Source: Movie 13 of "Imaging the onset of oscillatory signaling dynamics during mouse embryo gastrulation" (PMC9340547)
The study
The authors use light-sheet microscopy of cultured mouse embryos, from about E6.5 to E8.5, to follow LuVeLu, a fluorescent reporter of the segmentation clock gene Lfng, in newly formed mesoderm.

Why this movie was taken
Reporter signal was measured along a curved line of interest on the mesoderm surface, but cells were not tracked in those embryos. The authors therefore transferred the line onto published whole-embryo cell tracking of four other mouse embryos (McDole et al., 2018). This is a computer rendering of tracking data (made in Blender), not raw fluorescence; dots appear to be tracked cell positions. The available caption is cut off, so the meaning of the dot colours, the viewing direction and the scale bar length are not known. In the first and last frames only the upper-left panel, labelled Embryo A, is filled; the others are black. The clock reads hours:minutes, from -14:40 to 26:50, apparently in 10 min steps; zero is probably the time assigned to the start of reporter waves.

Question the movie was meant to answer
How do mesoderm cells near the line of interest move, relative to it, as the embryo grows?

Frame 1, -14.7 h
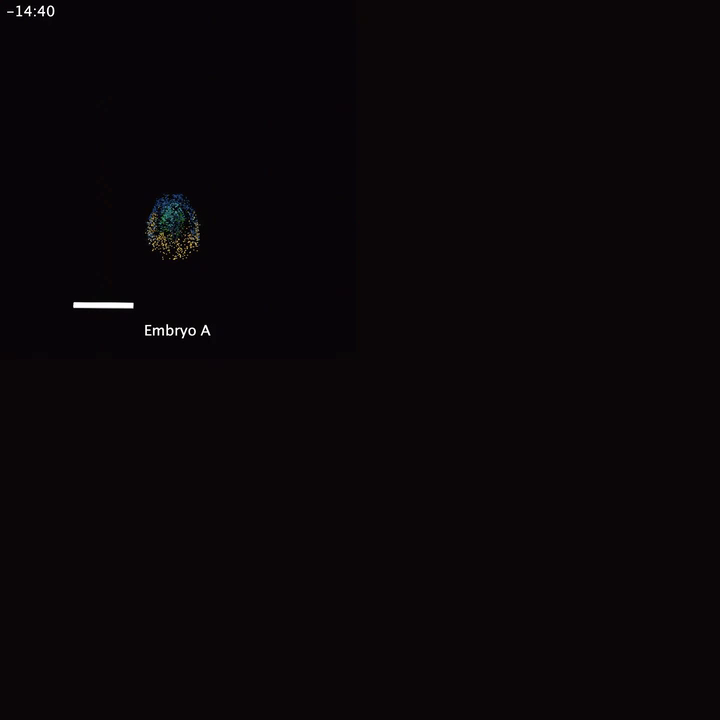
The embryo is gastrulating, or about to: epiblast cells pass through the primitive streak at the posterior, lose their epithelial junctions and spread as mesoderm between the epiblast and the outer endoderm. In the mouse, Wnt, FGF and Nodal drive this exit. Presomitic mesoderm later runs the segmentation clock, in which Notch signalling and its target Lfng cycle about every two hours, and waves of expression sweep through the tissue before somites form. A wave need not carry cells with it, because neighbours oscillating slightly out of phase can produce one while standing still. Cells could also flow past a fixed measuring line and alter the signal recorded there. Tracked cells from other embryos let the authors judge how much they do so; no Lfng activity is shown here.

At almost 15 hours before the probable onset of waves, Embryo A is still small and compact, its tracked cells forming a rounded, cup-like cluster about as long as the scale bar. The marked groups already occupy different territories, one centrally, one capping one end and one filling the other end and flanks, with some mixing at the sides. Whether these represent tissues, lineages or distance from the line is unknown. A single frame cannot reveal movement.

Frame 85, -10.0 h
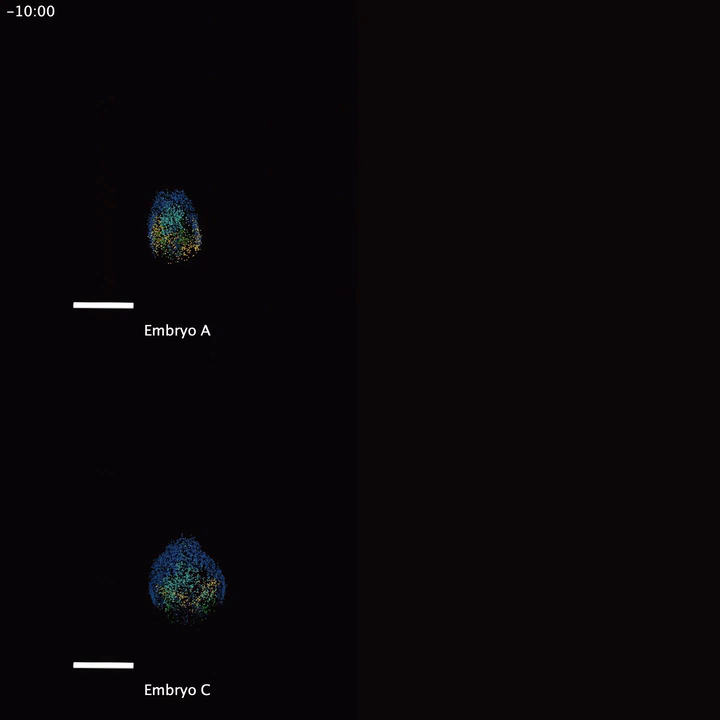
Embryo A is lengthening more than it widens while its cell groups begin to intermix. Over nearly five hours the tracked cluster grows about a tenth longer at almost constant width, becoming a tapered cup. Cells of the capping group extend farther along the flanks, and the central group reaches toward the opposite end, so the group that filled that end no longer holds it alone. The shift is gradual, with most of the mixing evident by the end of the interval. It fits mesoderm spreading between epiblast and endoderm as proliferation enlarges the embryo, but a changing set of tracked cells, or reassigned markings, could also contribute.

Embryo C enters where its record begins on the shared clock. It is already longer and much broader than A, and its capping group covers most of the flanks. Embryos aligned to the same time therefore differ in size and shape, so cell flow past the line may have to be judged embryo by embryo.

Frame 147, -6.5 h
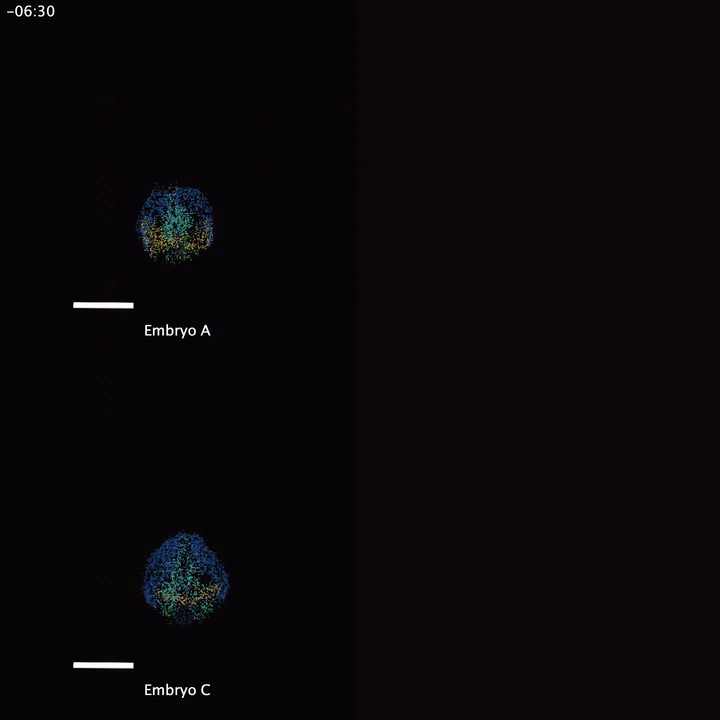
Embryo A switches from lengthening to broadening. For about two hours its width barely changes, then the tracked tissue spreads sideways by roughly a third in about 80 minutes, while its length increases only slightly. The mouse epiblast and mesoderm divide about every several hours, so proliferation alone is probably too slow. More likely the cup opens or flattens, perhaps as mesoderm spreads and fluid-filled cavities expand; a turn of the embryo, or its realignment in the rendering, could mimic this. Embryo C instead grows gradually, by about a tenth in both width and length, so the abrupt change is not shared.

In both embryos the central group now forms a midline column reaching into the capping group, with that group's cells on either side. This bilateral order fits coordinated tissue movement and weakens the earlier inference of intermixing in A, where near and far walls of the cup may have overlapped in projection. Cells can therefore shift sideways as well as along the embryo before the probable onset of waves.

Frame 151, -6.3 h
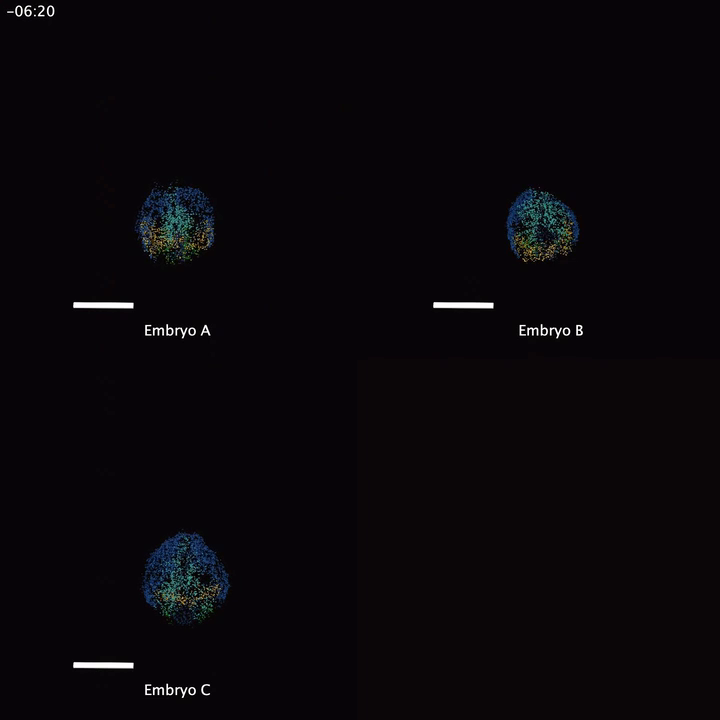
Embryo B enters here because its record begins at this point on the shared clock, so its appearance is not a developmental event. It is about as long and wide as A and smaller than C, and its cells follow the same broad plan: a central group flanked by the group that caps A and C. The proportions differ, though. B's central group is broad and reaches the capped end, leaving the flanking cells mostly as a rim that is thicker on one side. The group that forms a band across C lies in B as an arc at the opposite end. B may be at a different stage of mesoderm spreading, or tilted so that the flanks are seen edge-on; one frame cannot separate these.

A goes on broadening: it gains about 2 to 3% in width in these ten minutes, close to the pace of the preceding hour, so whatever opens or spreads its cup is still at work. C barely changes. Mouse mesoderm cells migrate at about 1 µm per minute along winding paths (PMC3704669), so each cell would shift by only several micrometres in this step, and A's gain probably sums small shifts across the whole tissue.

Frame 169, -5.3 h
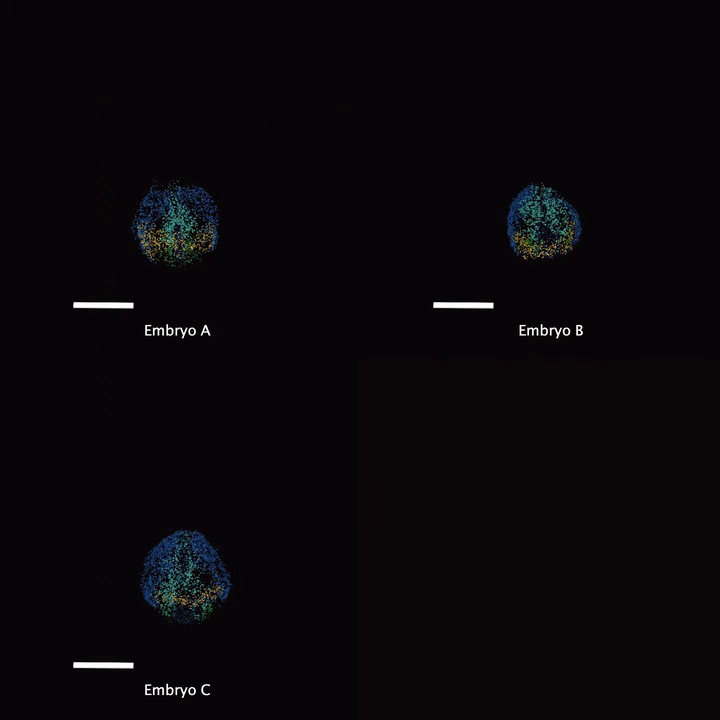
All three embryos are growing slowly while their cell groups largely keep their positions. Over an hour A widens by slightly under a tenth, gradually, and lengthens by less, so its fast broadening has given way to gentler spreading. B and C each expand by only a few per cent. Gastrulating mouse cells typically divide every several hours, so proliferation could supply much of this growth; A's extra width probably also reflects mesoderm spreading sideways or the cup continuing to open.

Cells in each embryo mostly move with their neighbours: the midline column stays between its flanks in A and C, and B keeps its rim and opposite arc. B's whole cluster shifts slightly toward its capped end, which could be embryo drift rather than migration within the tissue. The preserved order suggests that, over one hour, shared tissue displacement outweighs visible rearrangement between groups. Without a visible line of interest, however, cell movement across it cannot be judged.

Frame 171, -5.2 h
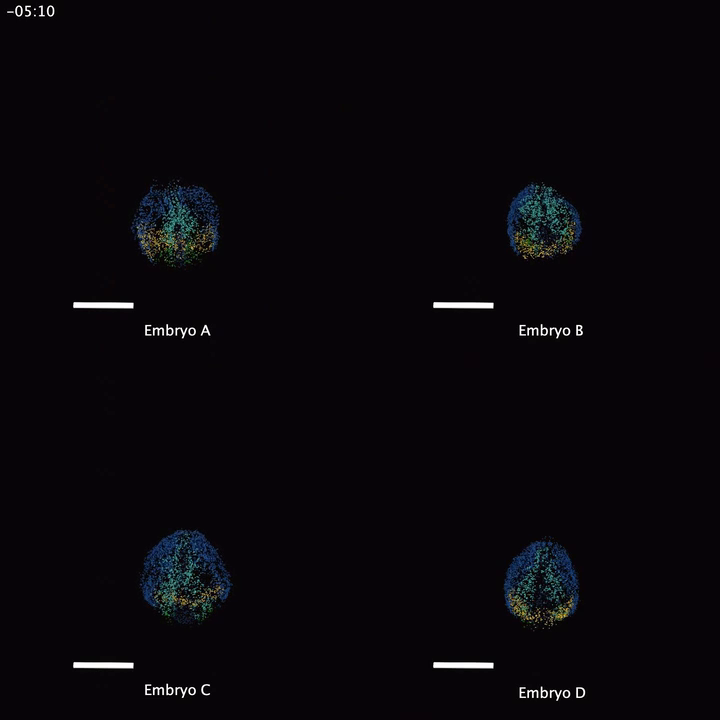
Embryo D joins because its record starts here on the shared clock, so its cells show an organisation already established rather than one arising in these ten minutes. D is about as narrow as B but nearly as long as C. Its central group is a slender column near the capped end and divides into two limbs toward the other end, around a faintly marked midline that still contains cells. The flanking group covers both sides almost evenly, and the group that arcs across B's end forms a similar arc in D.

In mouse gastrulation, mesoderm leaving the streak spreads as left and right wings, and D's paired limbs could reflect that, although the groups' identities remain unknown. All four embryos now share a bilateral plan but differ in proportions, through stage, individual shape or viewing tilt. D's even flanks make B's lopsided rim more likely to be a feature of that embryo or its tilt than a general pattern.

A, B and C hold their arrangement, as expected for slow tissue movement over so short a step.

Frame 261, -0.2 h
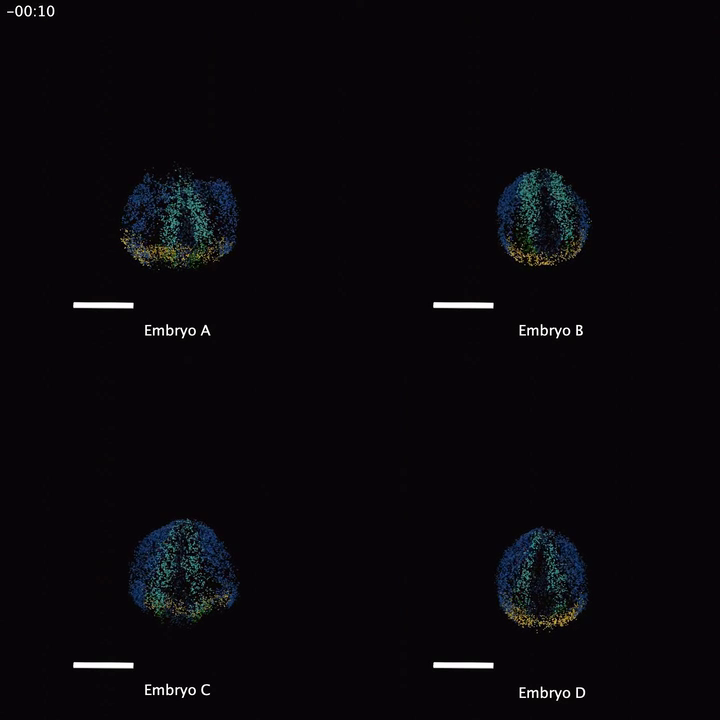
The central group is becoming two bilateral columns in all four embryos as they approach the probable start of waves. At first only D has clear paired limbs, while A and B show just a small gap; A, B and C part gradually, with the split obvious in both A and B by about -3.8 h. The limbs still meet near the capped end and separate toward the other, so D was probably ahead of the rest rather than differently built.

This layout suggests presomitic and other paraxial mesoderm flanking the axial midline, with lateral mesoderm outside. The group at the opposite end tightens into a crescent in A and B, resembling early cardiac or head mesoderm, but these identities are guesses.

A widens by about a third, B by about a quarter, C and D by about a fifth, all steadily. A and C lengthen less than they widen, D lengthens as much, and B lengthens more, by about a third. Proliferation and spreading could supply this growth; the split also requires cells to shift away from the midline, though overlying tissue or altered tilt may exaggerate it.

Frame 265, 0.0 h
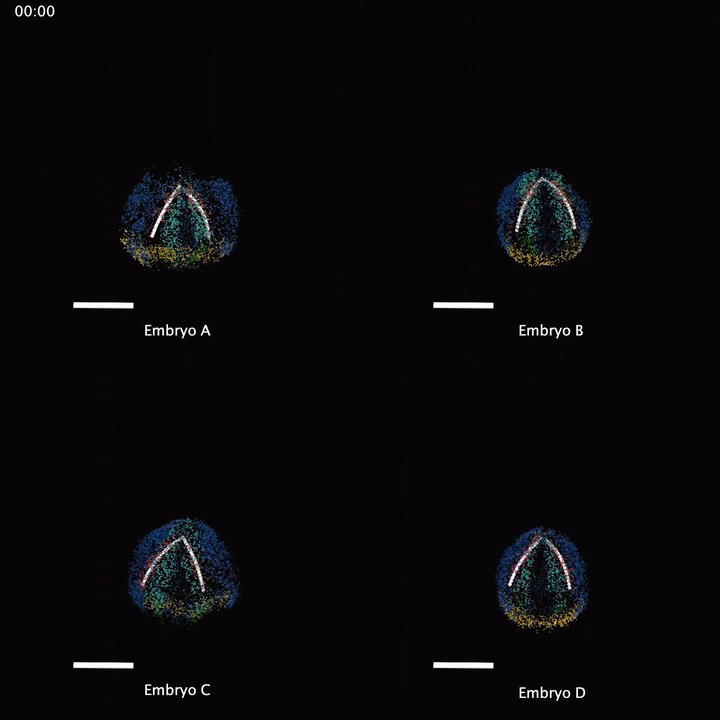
The mesoderm itself hardly moves in these ten minutes. What is new is the reference: a pair of curved lines appears at time zero in all four embryos, presumably the transferred lines of interest, which supports zero as the start of the measurement. In the study's own line movie, zero falls as the reporter rises from a low point after an earlier pulse, as expected for the first wave. Cells close to the lines also take on a new marking. It reports nearness to the line, not a change of fate or Lfng activity, and one step cannot show whether it will stay with these cells or pass to whichever cells lie nearby.

The lines converge near the capped end and diverge along the two limbs of the central group, mostly at or just outside their outer edges. The same pair of arms is drawn on a posterior view of the reporter embryo, so the converging end is probably posterior, near the streak. If the limbs are paraxial mesoderm, the lines would follow the path expected for clock waves travelling anteriorly. The fit varies: A's and C's lines are lopsided, one lying farther outside its limb than the other, whereas B's and D's are nearly symmetrical. The same line may therefore sample slightly different cells in each embryo and on each side.

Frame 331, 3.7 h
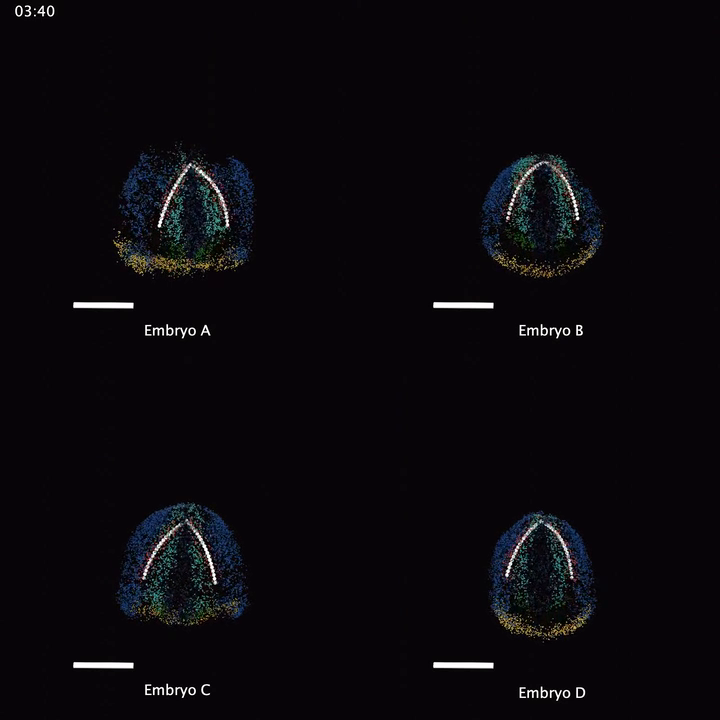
The mesoderm keeps expanding and starts to slide anteriorly past the open ends of the lines. Over 3.7 h all four embryos grow steadily; A lengthens fastest, by about a third, and only B widens as much as it lengthens, by over a quarter in each. The two limbs of the central group draw farther apart, so the faintly marked midline between them is wider in A and B. Axial or neural tissue may fill it if the limbs are paraxial mesoderm.

The lines lengthen by about 15 to 25% and change shape, so they are updated as the embryo grows. Marked cells keep to a narrow band beside them even where the tissue shifts relative to the line, so the marking is probably reassigned by distance at each time; it cannot show that the same cells have stayed. The shifting pattern of the tissue is more informative. Mesoderm that began at the open ends now lies roughly 5 to 15% of an arm's length beyond them, while that at the converging end keeps pace with the line. The distance to the crescent has grown by at least half. Cells therefore probably drift along the line and leave anteriorly.

In A and C the crescent also passes the small paired group, which lay beyond it and now sits between it and the limbs, perhaps as the cup uncurls or the head region begins to fold.

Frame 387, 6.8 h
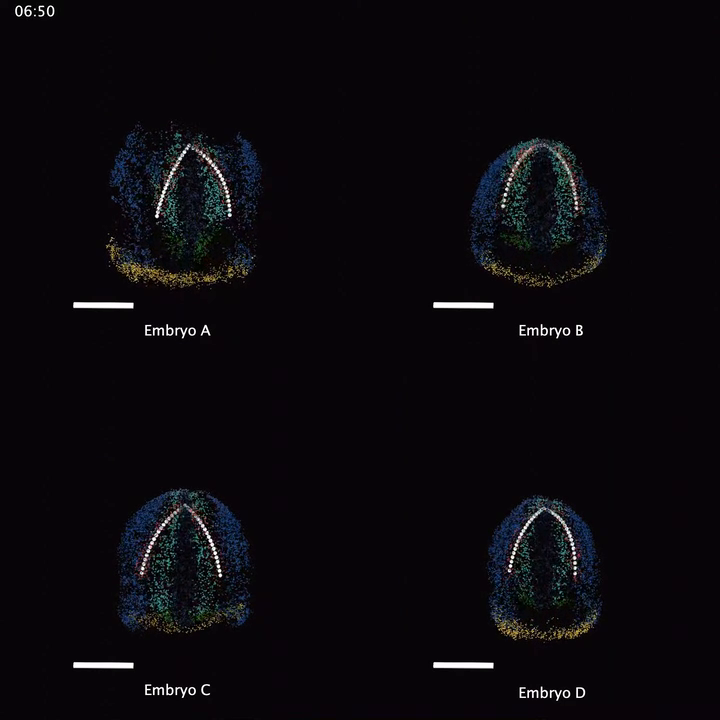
All four embryos now extend mainly along the axis: over about three hours each lengthens by roughly 15 to 28%, A the most, while A and B widen by about a tenth, D by less and C hardly at all. Proliferation alone would not favour one direction, so cells are probably also intercalating or migrating along the axis, although uncurling of the cup could add to it.

The extension is uneven. The lines lengthen by about 8 to 17%, but the stretch between their open ends and the crescent grows by roughly a fifth in D and more than half in A. In A and B, the small paired group near the tips of the limbs draws away from the crescent, so probable cranial mesoderm and heart-forming territories may be moving apart.

Marked cells still border the lines, but the marking appears to pass to whichever cells are near, so this says nothing about flow. The displacement of the tissue does: mesoderm that began at the open ends is now about a quarter of an arm's length beyond them in B and C, and about a tenth in A and D. Gradual anterior exit is therefore supported, at a rate that differs between embryos.

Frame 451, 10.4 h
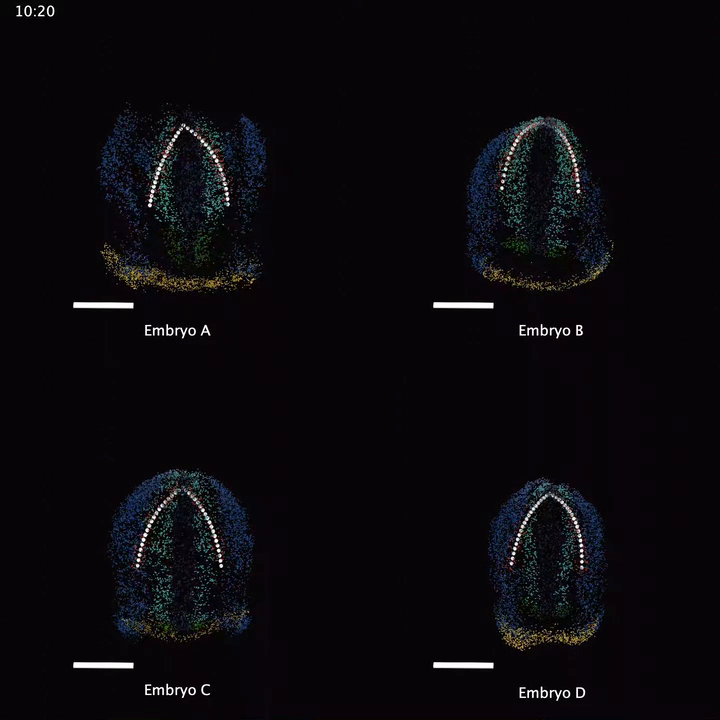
The mesoderm keeps elongating steadily along the axis: each embryo lengthens by about 15 to 20% over 3.5 h, with widening of about a tenth or less. Most of the displacement is at the converging, probably posterior, end while the crescent shifts only slightly. That fits new tissue being added from the streak as cells intercalate, though alignment of the embryos could decide which end appears to move.

The lines lengthen by only about 7 to 12%, while the stretch from their open ends to the crescent grows by a quarter or more. In A, B and D much of this growth lies in the central group's limbs, between the lines and the small paired group. If the limbs are paraxial mesoderm, older cells are probably passing out of the line's anterior end. The tissue at the converging end still travels with the line, so stretching of the mesoderm along the axis, rather than a stream entering from behind, seems to carry them out.

Mesoderm that began at the open ends is now about half an arm's length beyond them in B, a third in C and a fifth or less in A and D. B's marked cells look sparser near the convergence, but the marking tracks nearness rather than identity, so this does not measure flow.

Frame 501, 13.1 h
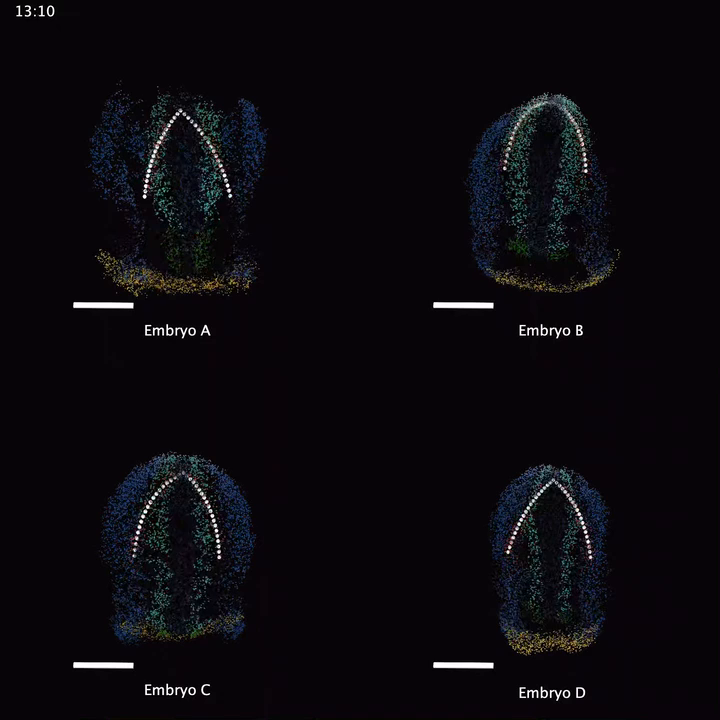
The mesoderm continues to extend along the axis at a gradual pace, with each embryo lengthening by roughly 10 to 15% and widening by only a few per cent. Again the converging, probably posterior, end advances while the crescent barely shifts, as expected if tissue is added or intercalates there.

The lines lengthen by well under a tenth in every embryo, least in B and C; in D their open ends mainly splay sideways, away from the limbs. Meanwhile the stretch to the crescent grows by roughly 15 to 30%, most in B, and B's limbs become longer and more slender. Mesoderm that began at the open ends at time zero now lies beyond them by about a fifth of an arm's length in A, a third in D, half in C and two-thirds or more in B. This strengthens the idea that paraxial-like cells pass out anteriorly.

The lines and the tissue also part sideways. In all four embryos the mesoderm that started at the two open ends is now some 20 to 30% closer together than the ends are, because the arms spread while the limbs stay slim. That is how tissue narrowing as it lengthens would look, although redrawing of the line contributes. Near B's convergence, more central-group cells lie outside the line on one side, so local sideways offset occurs there too.

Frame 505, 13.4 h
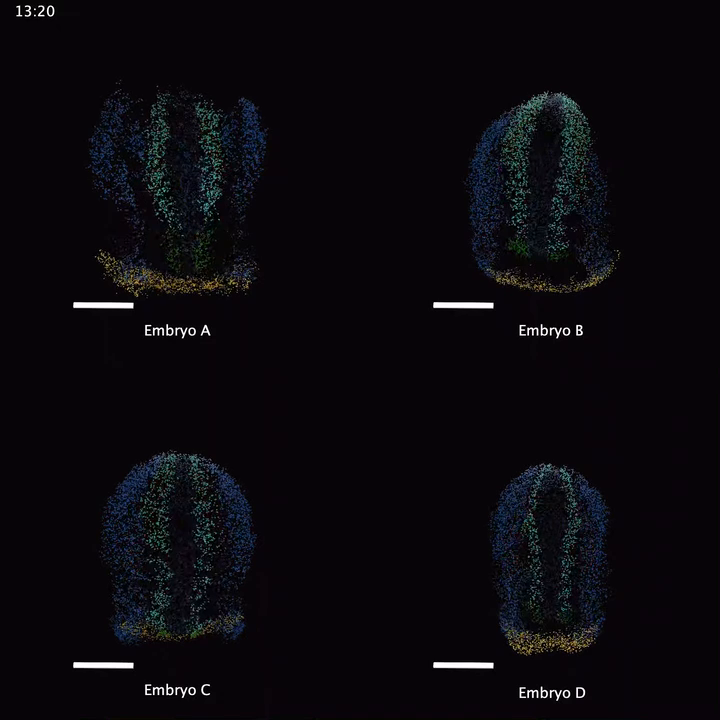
The mesoderm holds its shape over these ten minutes, as expected for slow tissue movement; what ends is the measurement. The lines disappear from all four embryos together and the special marking of nearby cells goes with them, so the analysed window probably closes about 13 h after time zero, or six to seven cycles if the clock runs at about two hours. This removes an annotation and does not show that the clock stops or cells change fate.

Without the lines, A's and C's central-group limbs can be seen to run separately almost to the probable posterior end, with a faintly marked midline between them, whereas they still met there at time zero. In A, the lines' converging part therefore crossed from limb to midline, while in D the open ends lay among flanking cells. If the limbs are paraxial mesoderm, the line probably sampled more than one territory by the end, so late reporter signal may mix cell populations.

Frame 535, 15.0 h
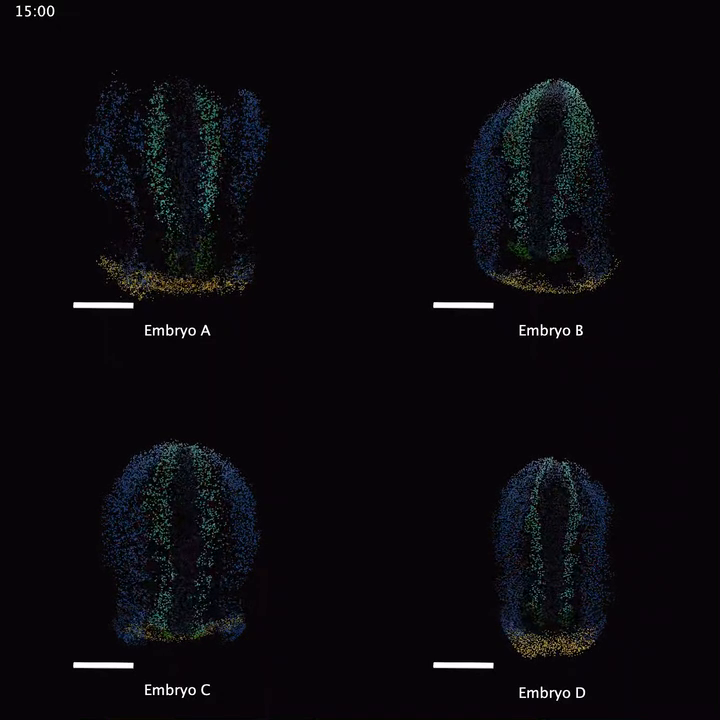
The mesoderm keeps extending along the axis after the measurement window has closed. Over 1.7 h the four embryos lengthen by about 5 to 8%, B the most, while A and C widen by only a few per cent and B and D hardly at all. This matches the earlier pace, so elongation continues steadily with no visible switch as the lines disappear.

B shows best where growth occurs: its central group advances at the converging, probably posterior, end, which tapers as the faintly marked midline lengthens, while the small paired group and the crescent almost hold their places. Continued supply from the streak or its neighbouring progenitors, together with intercalation, could produce this, though a slight tilt could sharpen the taper. B's flanking cells advance less at that end than its central group, so growth is probably stronger near the axis there.

B's limbs stay continuous, but C's are interrupted toward the crescent by gaps at similar levels on the two sides. These could be the first somite clefts, although patchy tracking could also leave gaps.

